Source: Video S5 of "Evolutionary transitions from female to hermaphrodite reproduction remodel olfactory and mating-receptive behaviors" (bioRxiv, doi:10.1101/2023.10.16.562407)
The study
The authors compare mating behaviours in male/female Caenorhabditis species and in closely related male/hermaphrodite species, and test how sex, age, mating history, partner species and a sensory-neuron gene affect them.

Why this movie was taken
It is a representative mate attraction assay in C. nigoni, a male/female species. Twenty wild-type virgin adult males were put on a lawn of E. coli OP50 bacteria on an agar plate at least 30 minutes beforehand; one roller female (rol-6 mutant, which moves in a tight circle and so stays roughly in place) was added at t=0. Single panel, transmitted light on a stereomicroscope with a phone camera; no fluorescent markers. Recorded for 3 min and played at 4x, so each distinct frame is about 0.4 s of real time. No printed clock or scale bar; males are about 0.8 mm long.

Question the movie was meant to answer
How do the males move and distribute themselves over the lawn, relative to the female and to each other, during the 3 minutes after she is added?

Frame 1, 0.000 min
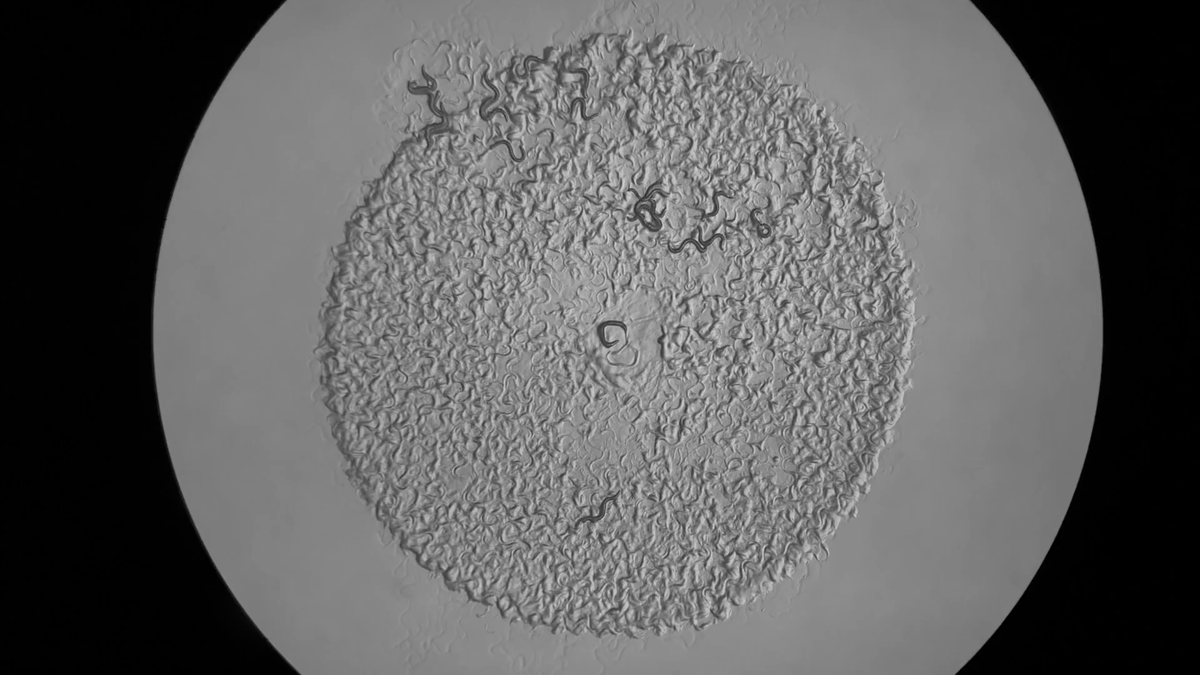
The system is a small mating arena, in which males must find a partner by smell and then by touch while crawling on their food. *C. nigoni* needs both sexes to reproduce, so a male's success depends on locating a female. In related work, virgin *Caenorhabditis* females release volatile pheromone that males detect with head chemosensory neurons, notably AWA. On contact, sensory rays in the male tail guide backing, turning and the search for the vulva. The *rol-6* collagen mutation twists the female's cuticle, so she circles in place and acts as a nearly fixed odour source. The assay asks whether the males' roaming becomes directed toward her.

At t=0 the female lies curved near the lawn's centre, a short looped track already beside her, and no male is touching her. The males have explored widely, since their sinuous tracks cover almost the whole lawn, yet they are unevenly spread. Several lie near one edge, others form a tangled knot and small groups several female-loop widths from her, and at least one is alone on the far side. The knot shows males contacting one another, possibly misdirected mating or clumping that began before she arrived. Overlap prevents a count of all twenty. This single frame cannot show attraction; it gives the starting distribution.

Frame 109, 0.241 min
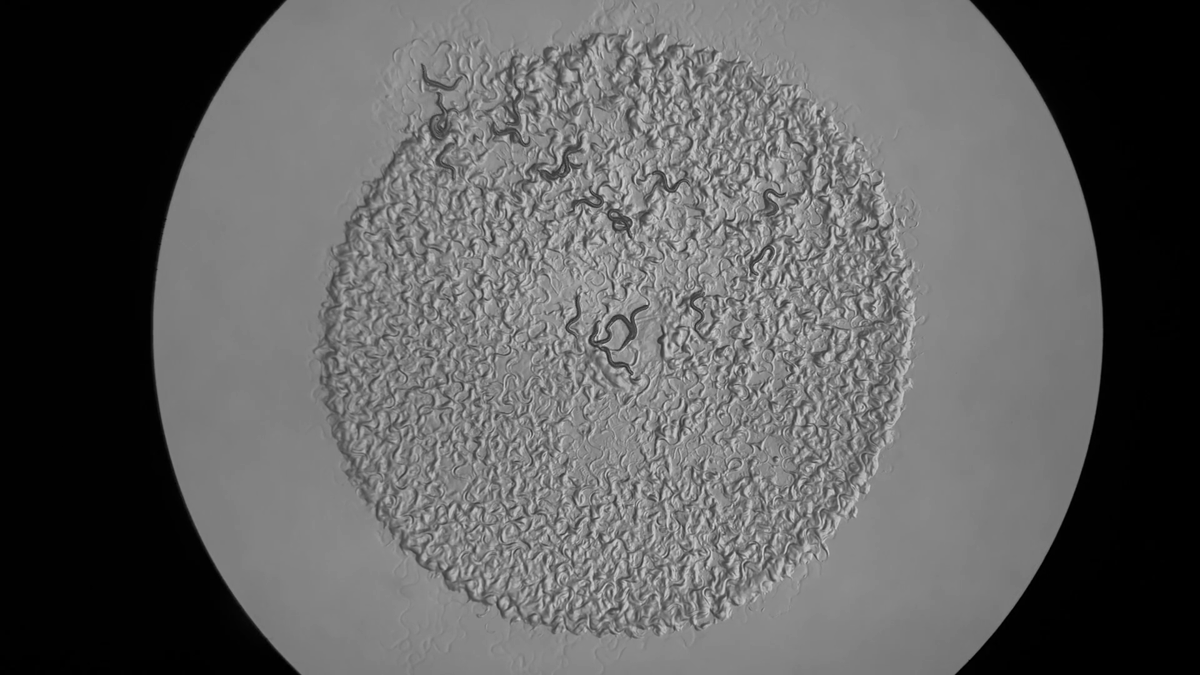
The males have shifted from dispersed roaming to converging on the female, the response expected if they sense her at a distance. The lone male on the far side crosses several body lengths of lawn almost directly to her, while others approach from the opposite side. The first male touches her within about 10 s, and by 14 s two or three are against her body, with others close by. Approach from opposite directions argues against a shared drift, and is probably chemotaxis up a volatile gradient through head neurons such as AWA, though this movie does not identify the cue or the cells.

Males from the central knot peel away toward her, and several edge males advance inward, so male–male contact is at least partly giving way to mate search. A few remain entangled or coiled at the edge. The contacting males lie along the female, which probably marks the start of tail-guided scanning, but vulva location and copulation cannot be resolved.

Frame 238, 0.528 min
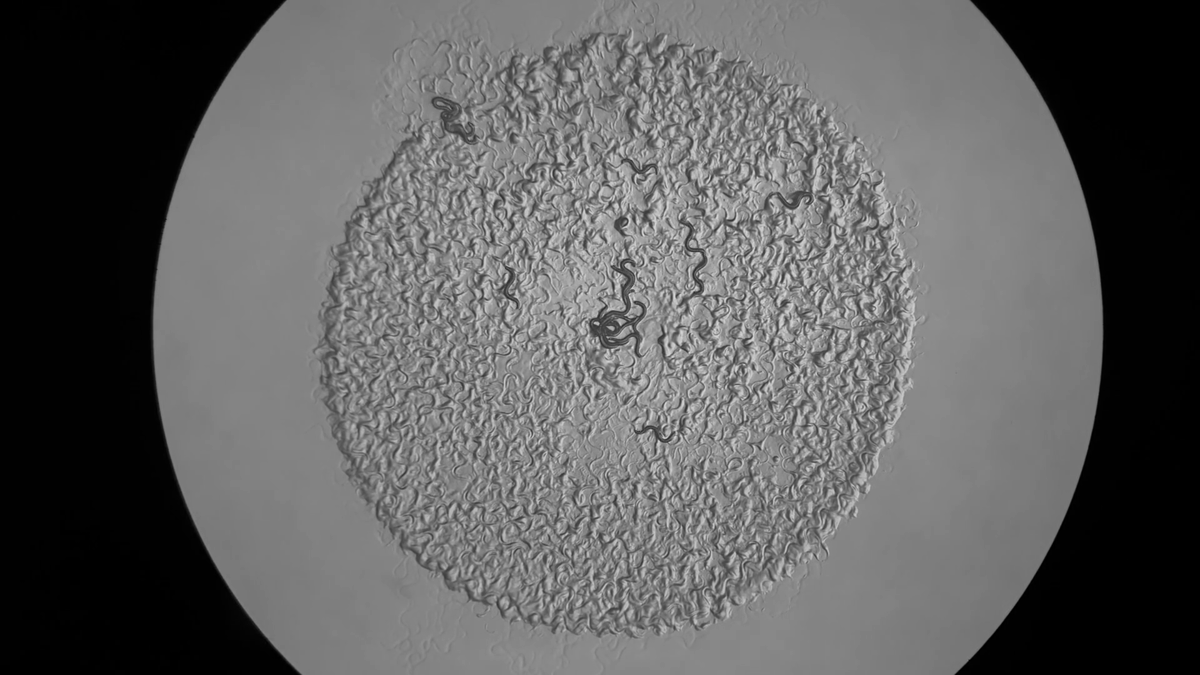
Recruitment to the female is speeding up: two or three males in contact have become a tangle of roughly half a dozen, and overlap prevents an exact count. Most arrivals come from the former central knot, which breaks up as its members stream toward her, mainly after about 25 s. Others from nearer the edge advance behind them.

The males also seem to correct their course. One passes her flank about three body lengths away, continues beyond her, then curves back beneath her. Another crawls past her other side without touching, bends into an arc about a body length below her, and turns up to make contact some 7 s later. The far-side male that reached her early keeps hold and folds into the ring of bodies. This fits repeated sampling of a local odour gradient: in *C. elegans* males, head AWA neurons promote forward movement in rising pheromone while male tail PHD neurons trigger reversals when it falls (PMC13013886), though nothing here reports either cell.

Not every male responds yet. Several at the lawn edge draw into a tighter knot, so male–male contact may compete with her cue. The central knot, by contrast, empties by about 27 s and leaves only a dark, coil-shaped groove pressed into the bacteria. New arrivals also lie alongside other males, so male-derived cues or misdirected scanning could add to the clustering. Copulation remains unresolved.

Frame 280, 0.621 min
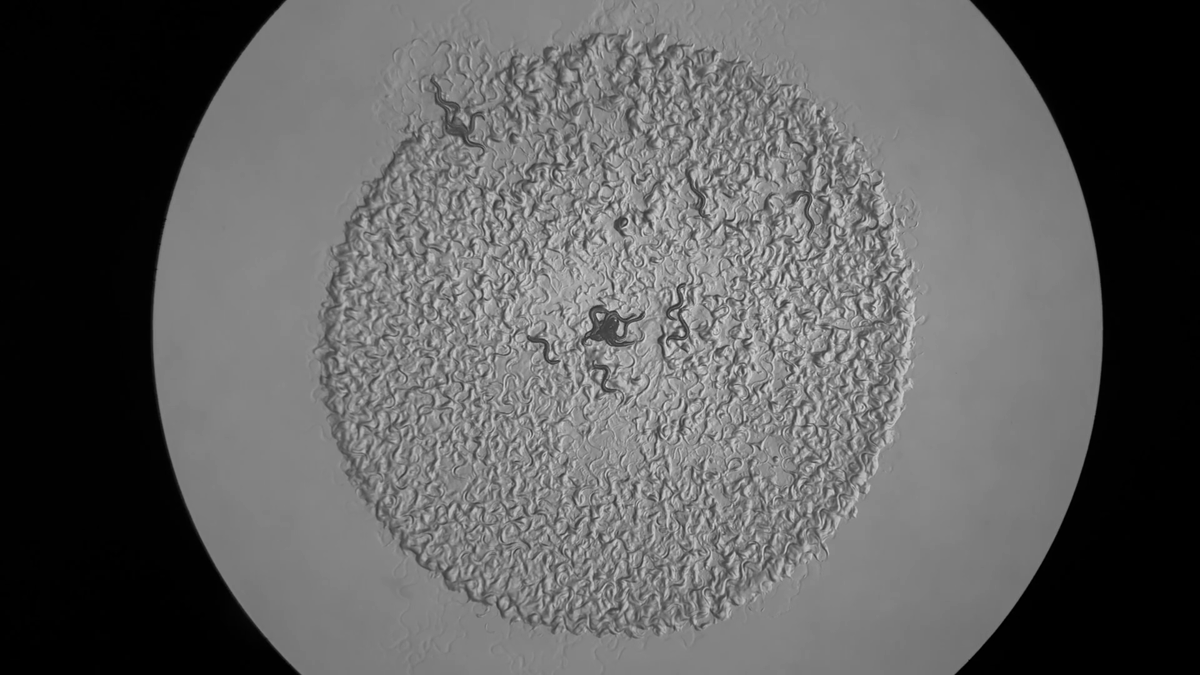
Males are now gathering around the female from several sides, and those already with her pack into a tighter, overlapping mass. Over about 6 s the males trailing from the former central knot draw fully into the tangle, which stays where she was. The male that had passed her and curved back beneath her crawls up to roughly one body length away, another closes in from the flank, and two travelling nearly head-to-tail come down on the opposite flank, the leader bending toward her. This supports a distance cue centred on the cluster, though the tandem pair could partly be following each other or a shared track.

The packed males keep changing posture, probably scanning whatever body they touch, female or male. Crowding probably obstructs access to her vulva, but contacts inside cannot be resolved.

The edge knot begins to loosen, with bodies extending both inward and outward, so this is not yet clear recruitment. Another male travels across the lawn without closing on her. The old central knot site holds only its groove, so the edge is now the one place where males remain clumped away from her.

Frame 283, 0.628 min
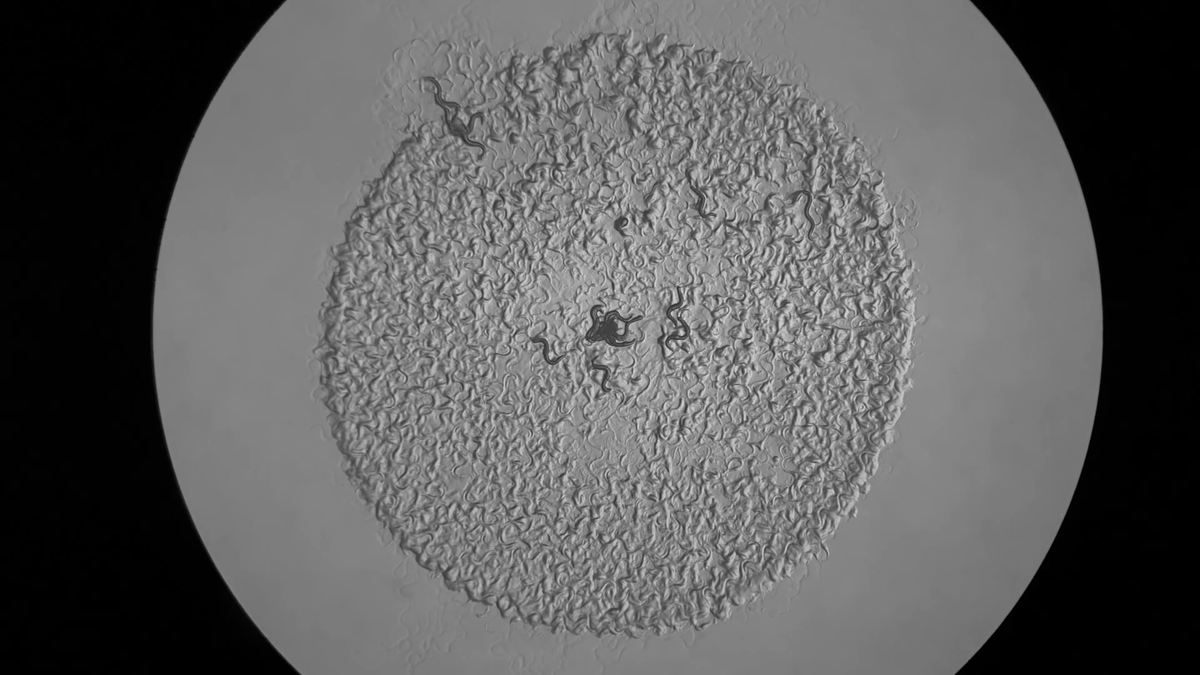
The males keep converging on the female, but over 0.4 s this amounts to less than one undulation cycle, so the distribution is essentially unchanged. The two nearest single males each crawl forward by only a fraction of a body length. One bends its leading end toward the cluster, and the other pushes its leading end closer while its rear follows along the same curves. Both fit continued approach up a local cue, although a single bend could be ordinary undulation.

The tandem pair stays in contact. The leader's tip, which had pointed toward the female, now swings away, so the bend noted earlier is weak evidence of steering, and the follower may be tracking the leader.

Within the cluster, a looped body opens into a free hook and others draw in alongside it, which is probably males shifting their grip or scanning position. At the lawn edge, one male of the knot extends its outer end slightly further outward, away from the female.

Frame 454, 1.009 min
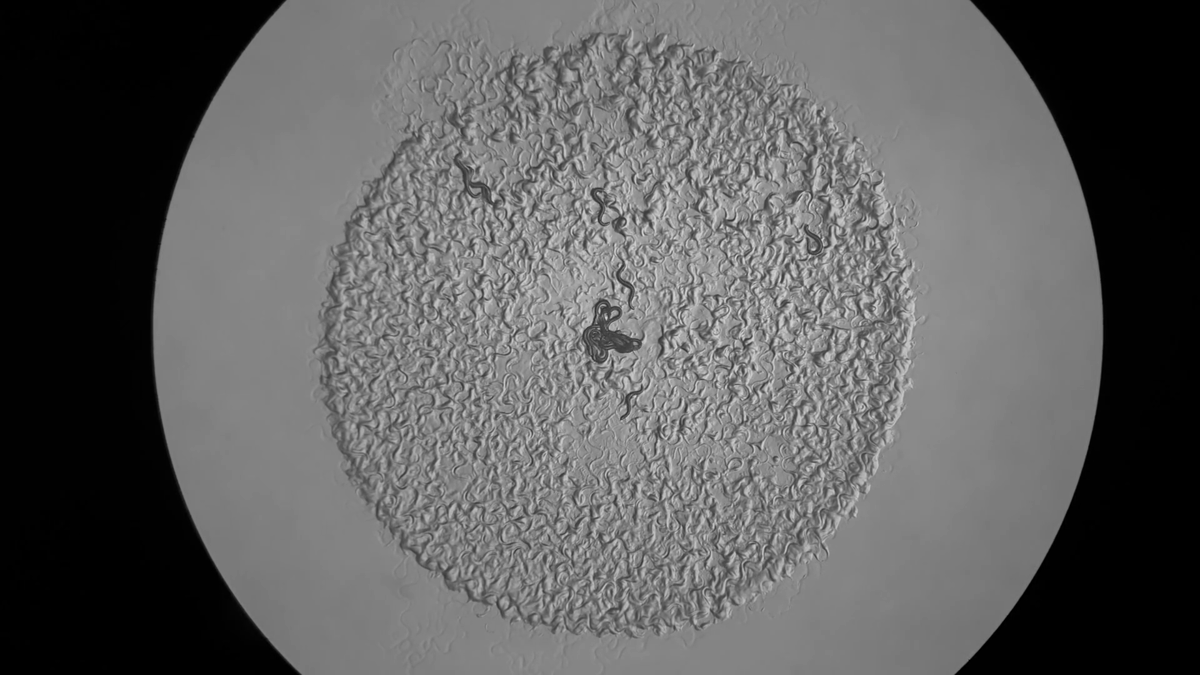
Recruitment to the female continues and now reaches the lawn edge. The tandem pair curves around beneath her within about 8 s and then turns into the cluster, as do the nearby single males. This strengthens the case for local gradient steering, although the follower may still be tracking its leader.

Two males leave the edge knot and crawl inward nearly side by side, but halt after about 14 s where the central knot used to be, entangled with each other. The first threads through the groove left there and heads for the female about 5–6 s later, while his partner is still at the site. Male–male contact therefore seems to delay mate search without abolishing it, although male-derived cues left in the groove could also have held them. The remaining two edge males move only slightly inward. The wanderer that had seemed indifferent loops around her flank and is now within a couple of body lengths below, so he may be sampling her gradient. Six males are visible outside the cluster.

The cluster stays anchored but spreads from a compact ball into looped lobes, with several bodies aligned in parallel. Latecomers are probably scanning other males because access to her is crowded; copulation remains unresolved.

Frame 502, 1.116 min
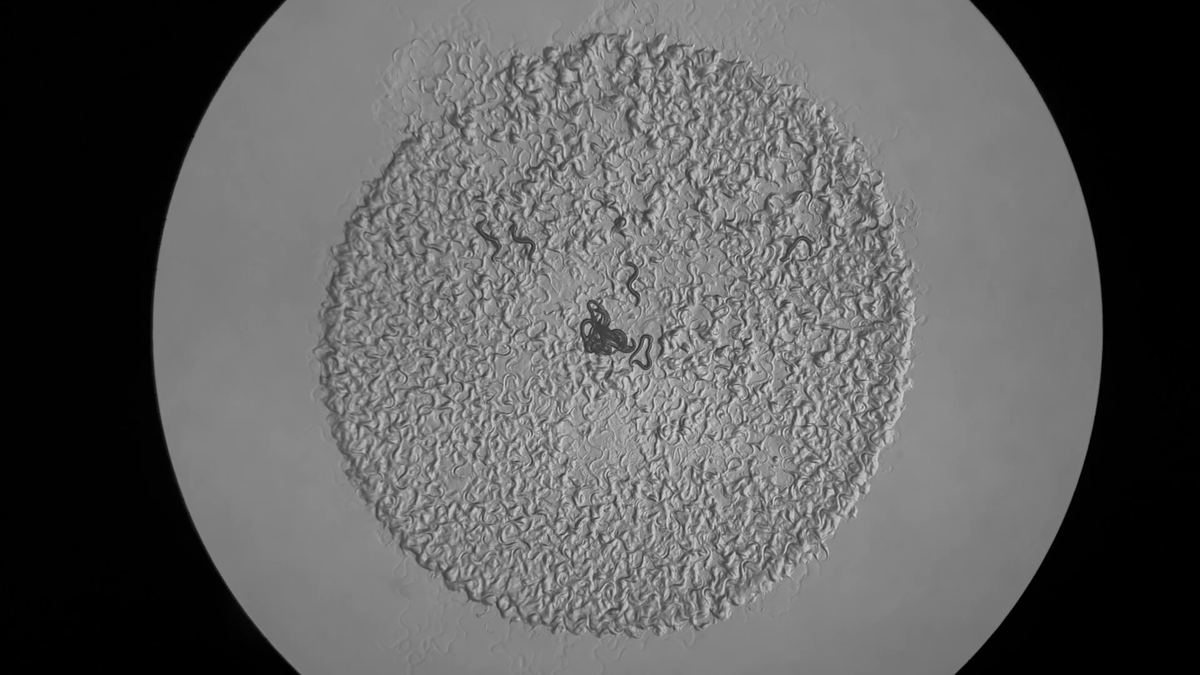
The female keeps drawing in the remaining males, including some that had seemed held by other males. Within about 3 s, the male above the cluster bends down its flank, while the former wanderer crawls up from below to the same side. His arrival strengthens the earlier guess that he was sampling her gradient. One or both then fold into a tight loop beside the mass, probably turning or scanning after contact. Their bodies cannot be separated cleanly.

The second male of the pair that had paused at the old knot site now follows his partner's course and covers about half the distance to her, leaving only the groove behind.

The last two males from the lawn edge, which had been crawling inward entangled, separate and both advance, so male–male contact again looks like a delay rather than a refusal. The far-flank male uncoils into an arch, but barely approaches.

The anchored cluster tightens and rearranges its loops, consistent with crowded males competing for contact. Copulation remains unresolved.

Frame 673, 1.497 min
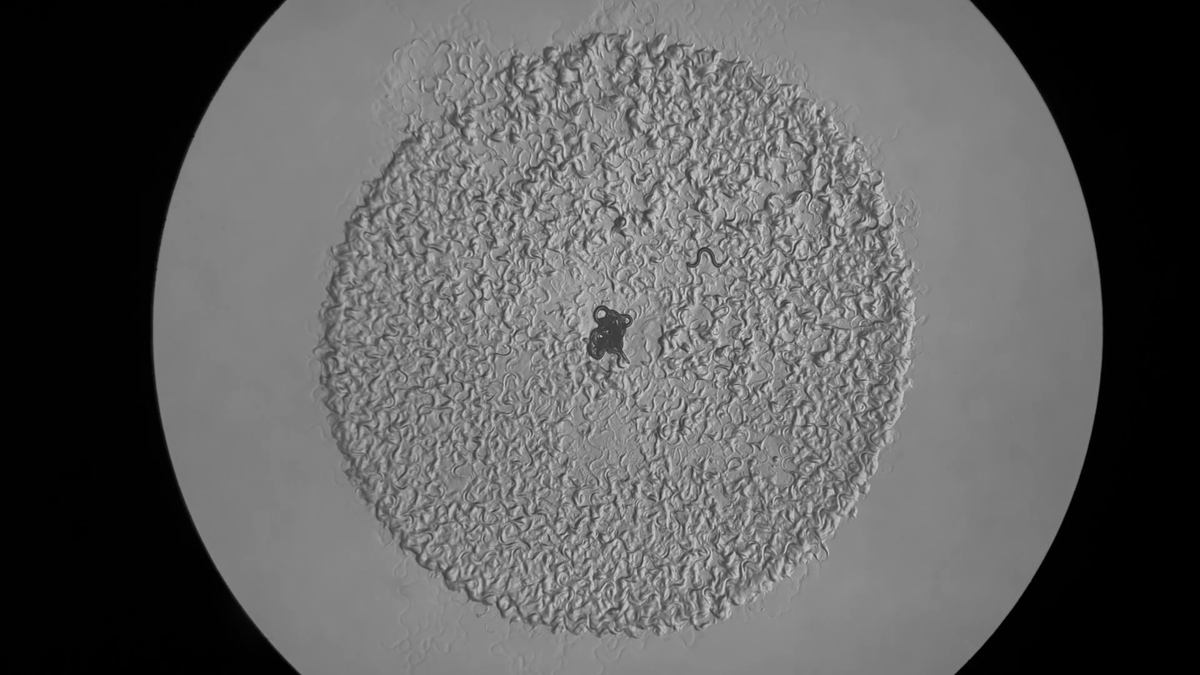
The female has now drawn in nearly every visible male, leaving just one outside the cluster. The male halfway from the old central knot and the one looped beside the mass merge with it within about 4–8 s. The two males that had separated after leaving the lawn edge follow: the leader arrives first, and the second curves down her flank and turns in by about 11 s. Males that had been held in contact with one another thus arrive late rather than not at all, although greater starting distance may also have contributed to their delay.

The far-flank male, previously barely approaching, now crawls slowly but steadily inward and covers roughly 40% of his distance. Nearly all of his displacement, slightly under two body lengths in about 23 s, brings him closer to her, so he is steering adequately and is late mainly because he is slow.

With few arrivals left, the cluster pulls its projecting loops into a dense knot that stays anchored. Males probably keep pressing and scanning for contact, gripping one another as well as her. Whether any is copulating remains hidden.

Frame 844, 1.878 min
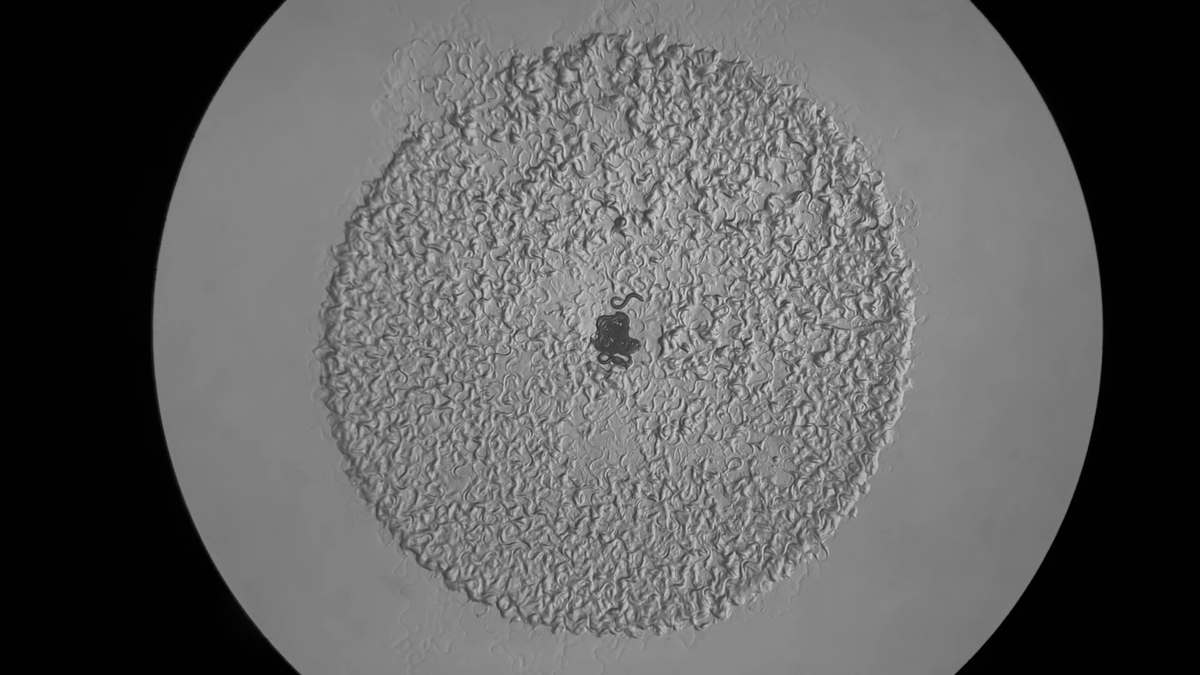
The last outside male is now completing the convergence on the female, crawling steadily but slowly along a nearly direct path, just under two body lengths in about 23 s. That is roughly a third of the speed of the male that first crossed from the far side, so he probably senses her direction well enough but moves slowly. He ends only about a tenth of a body length from the cluster, without visible contact. Close to the mass, his leading end curls into a tight loop, perhaps a sharp turn to resample a cue now coming from a broad source, though an exaggerated bend is also possible.

No male leaves the cluster, so whatever holds them, female cues or contact with her and other males, outlasts their arrival. The cluster barely drifts but keeps reorganising: several bodies fan out about halfway through the interval, then draw back in within roughly 4 s, and new loops form beneath. This fits males repeatedly scanning and jostling for access. Neither the female nor any copulation can be distinguished inside.

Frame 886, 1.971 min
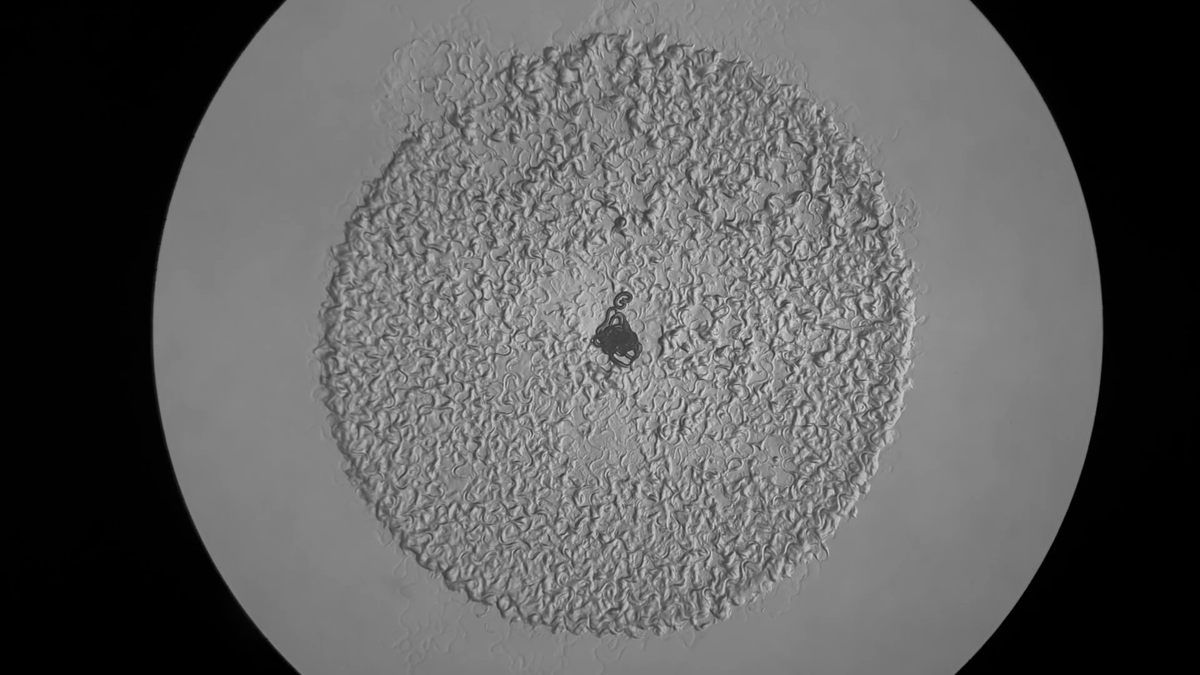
The last outside male stalls just short of the cluster, and the gap is closed mostly by males already inside it. Over about 6 s he stays almost in place while his loop tightens into a nearly complete coil. A brief resampling turn should have opened again, so this weakens my earlier interpretation. He may instead be pressing his tail against his own body, a misdirected form of the contact response that starts scanning, though head and tail cannot be distinguished here.

Meanwhile the cluster's near side, compact at first, pushes out arched bodies over the last 3 s or so, and the tallest arch reaches or almost reaches him. These males are probably sliding along one another as they scan, rather than seeking him. On the opposite side, small loops merge into broader arches, and a side bulge is drawn back in. No male leaves, so the group stays anchored while its members keep jostling. Copulation remains hidden.

